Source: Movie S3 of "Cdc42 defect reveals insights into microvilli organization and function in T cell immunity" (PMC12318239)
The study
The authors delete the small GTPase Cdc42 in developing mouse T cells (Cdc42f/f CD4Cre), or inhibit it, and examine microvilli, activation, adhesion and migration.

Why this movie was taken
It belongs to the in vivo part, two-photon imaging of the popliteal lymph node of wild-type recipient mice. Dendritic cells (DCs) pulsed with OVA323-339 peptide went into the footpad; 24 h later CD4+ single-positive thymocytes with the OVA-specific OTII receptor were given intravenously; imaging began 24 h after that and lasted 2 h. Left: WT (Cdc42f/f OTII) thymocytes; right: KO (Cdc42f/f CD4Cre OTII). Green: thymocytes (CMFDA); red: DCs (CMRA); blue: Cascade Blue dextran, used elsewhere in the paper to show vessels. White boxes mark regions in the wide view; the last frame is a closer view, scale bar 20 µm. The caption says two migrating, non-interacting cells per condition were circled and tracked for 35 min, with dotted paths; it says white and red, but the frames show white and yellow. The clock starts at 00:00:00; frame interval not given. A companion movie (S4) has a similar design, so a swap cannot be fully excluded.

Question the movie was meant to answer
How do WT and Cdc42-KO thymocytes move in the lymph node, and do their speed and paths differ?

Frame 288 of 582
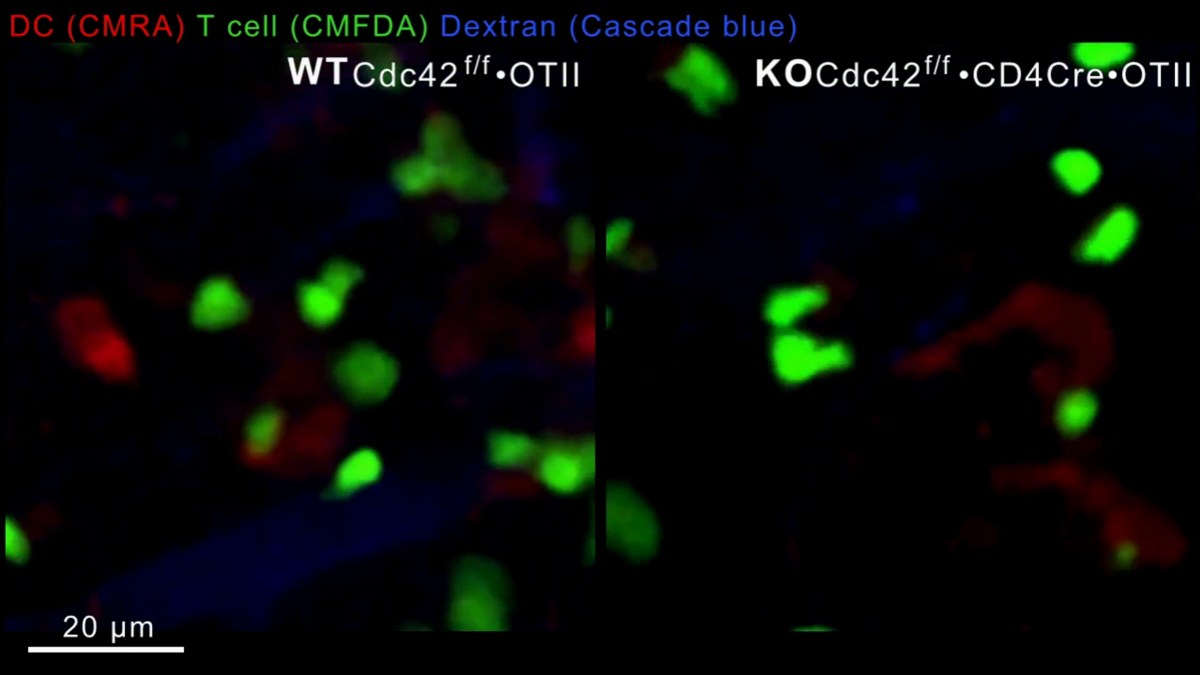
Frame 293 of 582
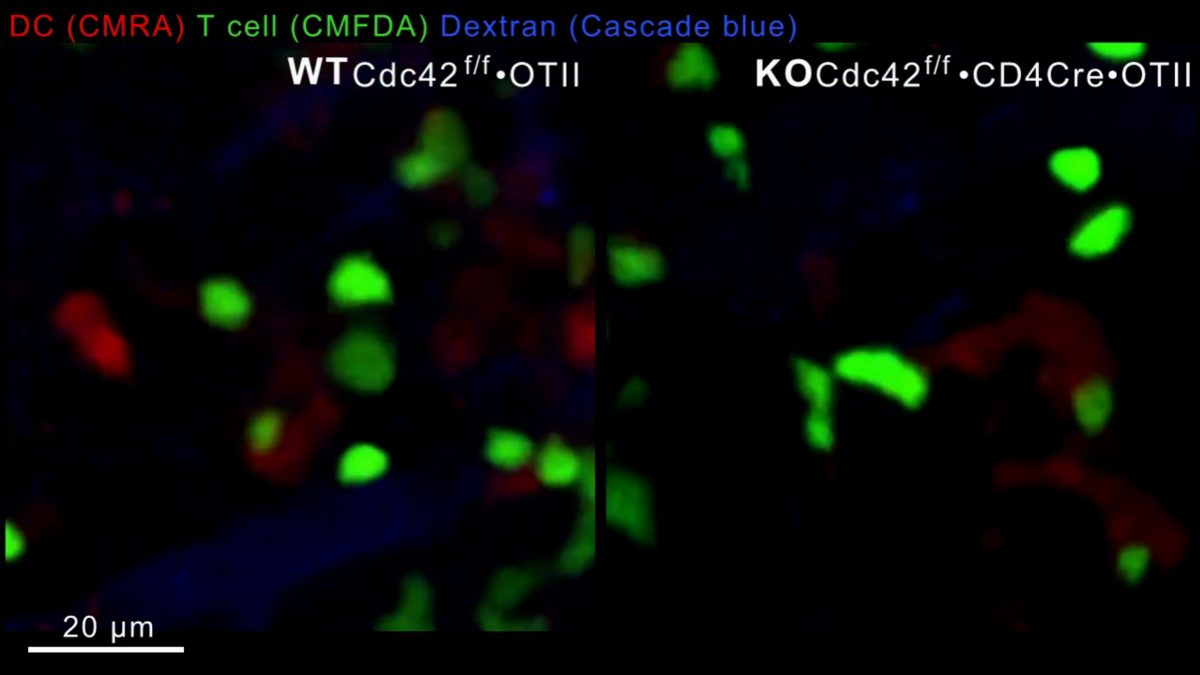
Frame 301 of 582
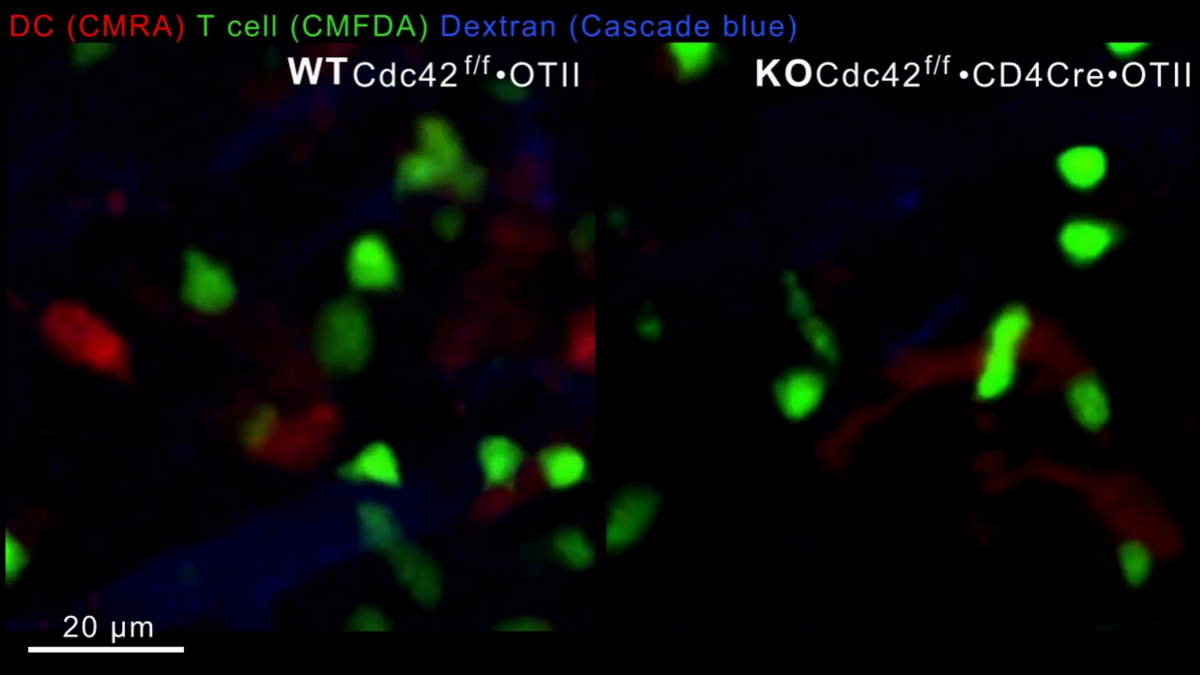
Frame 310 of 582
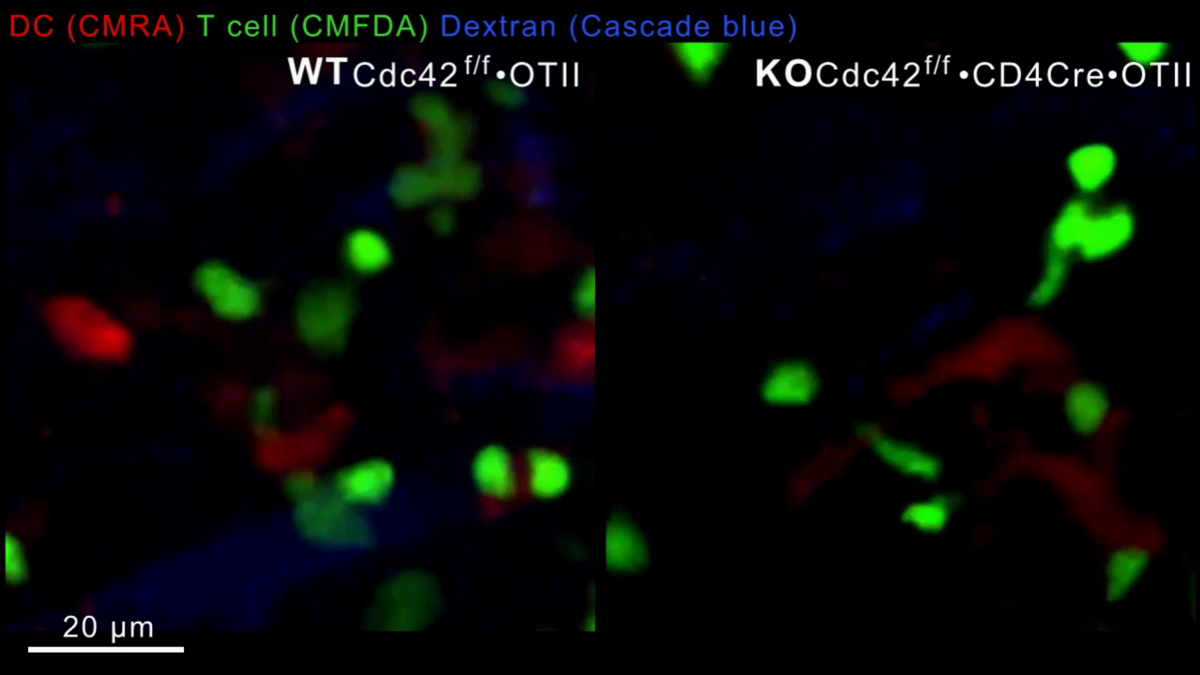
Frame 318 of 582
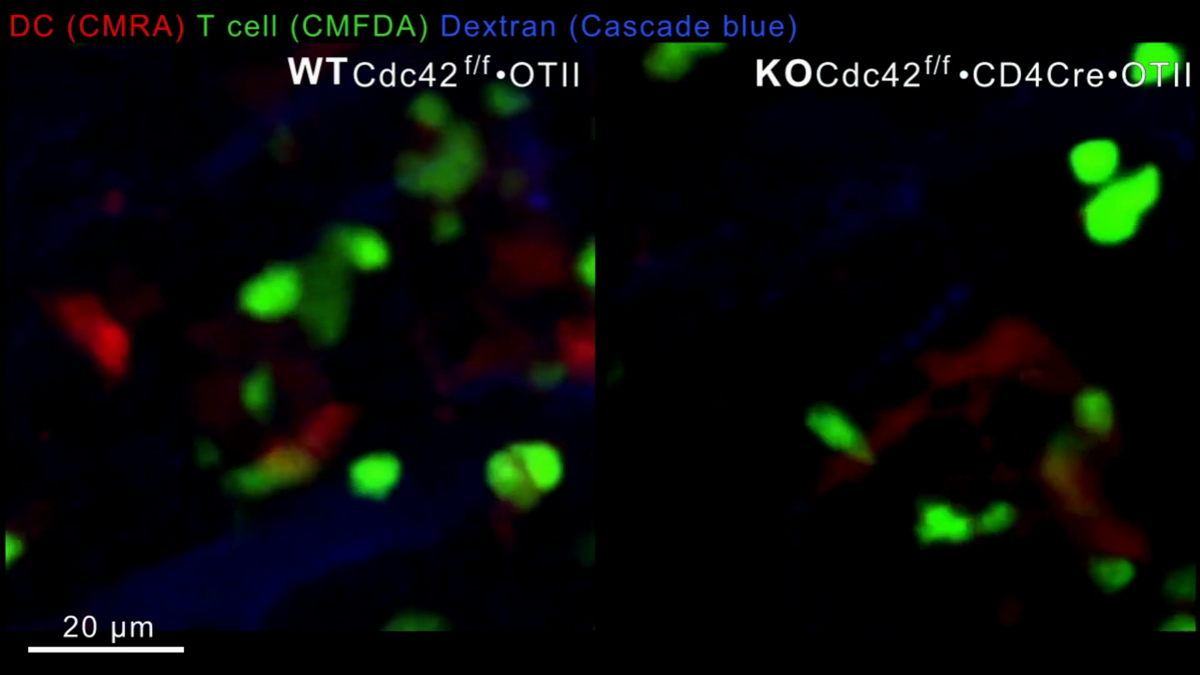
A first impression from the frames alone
Some Cdc42-deficient thymocytes become thin, beaded and apparently segmented while crawling. Frames: a dim KO cell thins into a beaded string around frame 301, squeezes past a compact neighbour, and a rod probably representing the same cell continues at frame 310. Another thin object below the DC at frame 306 seems to be in two parts. In the wide view, strung or segmented green pieces also lie beneath the DC at about frames 142-153, probably overlapping in time with the same period. Nothing this beaded is obvious in the WT close view. Established knowledge: DOCK8 activates Cdc42, and DOCK8-deficient T cells overstretch and can fragment in dense tissue (cytothripsis). Inference: loss of Cdc42 might reproduce a mild form of this shape-integrity defect, separating intact propulsion from poor cohesion of front and rear. Several dim cells in line, or a cell leaving the imaged depth in parts, would look similar.

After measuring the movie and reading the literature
Beaded T cell: probably a depth effect
One Cdc42-lacking T cell that seems to break into beads in a mouse lymph node was probably only partly inside the imaged slab, and a nearby "two-part" object was another cell arriving; the movie shows no cell falling apart, although rare thin stretched shapes were somewhat more common without Cdc42.

First, the limits. Breakage of a cell can be shown only with z-resolved membrane and nuclear labels, which this movie lacks. No independent replicate was available: S4 is the same recording and the S2 count failed. My own general test of depth clipping came out against it.

T cells crawling in a lymph node are elongated and move in and out of the imaged slab. One KO cell here does look beaded. It enters bright, fades, appears as two faint pieces at frame 298 and a string of 13.6 by 3.2 um at 301, then leaves as one rod; its identity through the overlap at 303-306 is inferred. Its integrated green falls five-fold and returns to two thirds, and at a low threshold it is one object at all 11 measured frames. A broken cell would not be expected to lose and regain dye; a cell partly out of the slab would. The second object grows from a speck to a full cell, touches the first and separates: another cell. The wide-view pieces are the same event. So the claim rests on 1 cell, for which I favour partial depth capture at about 70%.

That reading does not extend to all thin KO shapes. Among tracked cells faster than 2 um/min, 20 extreme thin KO views (19 tracks) were somewhat dimmer at the peak, but only 5 of 20 fell below 0.6 of the local maximum and integrated signal was not reduced. Most are better read as fast cells stretching.

Is there a genotype effect? Extreme thin objects are 20 of 6,152 KO and 4 of 6,532 WT. KO cells are faster, as the authors report. Bright tracks above 2 um/min show no effect on mean aspect ratio after speed adjustment (+0.03, 95% -0.06 to +0.13; 61 WT, 147 KO tracks), and necking and small bright bodies are similar. Against my reading: unadjusted aspect ratio is higher in KO (p=0.015), and above 4 um/min bright KO points are thin in 16% of 186, WT in 0 of 13. A modest stretch difference in the fastest cells is therefore open, at about 12%. WT also shows a two-lobed string.

The paper reports no cell shape in the node. The nearest paper opened finds fragmentation of Dock8-null dendritic cells and a Cdc42-dependent central actin pool; a review describes overstretched DOCK8-deficient T cells. The mechanism is plausible but untested here. No fragment release or death was seen in the featured cell. A z-resolved comparison of equally fast WT and KO cells would decide.

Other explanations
(a) Real shape-integrity defect with breakage (cytothripsis-like): about 4%. No persisting fragment seen in the featured cell; bright small bodies per frame 1.1 WT, 1.3 KO (30). (b) Cdc42 loss gives reversible over-stretching without breakage: about 12%. For: extreme thin objects 20 KO, 4 WT (17), and 19 against 4 tracks among faster cells (37); looser linking at 4-12 um/min and brightness 110-256: thin 75 of 722 KO, 10 of 263 WT (23); bright and >4 um/min: thin 16.1% of 186 KO points (69 tracks), 0 of 13 WT points (9 tracks) (30). Against: dim fast cells equal (14.9% of 47, 13.6% of 44), no speed-adjusted effect on mean aspect ratio, necking alike, one recording each. (c) Ordinary stretching of fast T cells with a tail: likely accounts for most thin shapes and contributes to the featured one. (d) Two or more cells in line: about 8% for the featured object; seen for the 312-316 object (two cells). (e) Motion during the z stack: possible contributor (about 3.7 um per frame), untested. (f) Dying cell: about 3%, against recovery and continued movement.

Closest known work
Nearest opened: PMC12307229 (passages): Dock8-/- dendritic cells fragment in collagen, and Cdc42 inhibition or dominant-negative Cdc42 lowers the central actin pool. Same: DOCK8-Cdc42 and cohesion; differs: dendritic cells in vitro, true fragments. PMC13314484 (review, opened): DOCK8-deficient T cells elongate and undergo cytothripsis, with Cdc42 and PAK2 as the likely route. PMC4267229 (Zhang 2014, the primary paper): attempted, not in the open collection (28), known here only through the review. Shen 2025 (Sci Immunol): through the review only. PMC13738519: abstract only (27). What would be left as new: over-stretching of Cdc42-null T cells in a node, which this movie does not establish.

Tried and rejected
Depth clipping as the general explanation of thin KO shapes: tested and came out against. S4 as replicate: same recording (23). S2 counts: contaminated (32). Time strips of six KO thin cells (23): each is compact or a single rod again within a few frames, but one stretches again (134, then 139-140) and one has an unassigned second body at 190-191; only 2 of 6 (58 and 65) are clearly faint beforehand. No matching WT strips were made. Blur between panels: normalised edge sharpness 0.225-0.257 WT, 0.233-0.272 KO, KO slightly sharper, which could let thin KO shapes pass a width cut more often; not corrected (23). Raw KO excess: partly confounded by speed (links above 4 um/min 14.7% KO, 6.9% WT; 17). Duplicate frames were removed (2, 10).

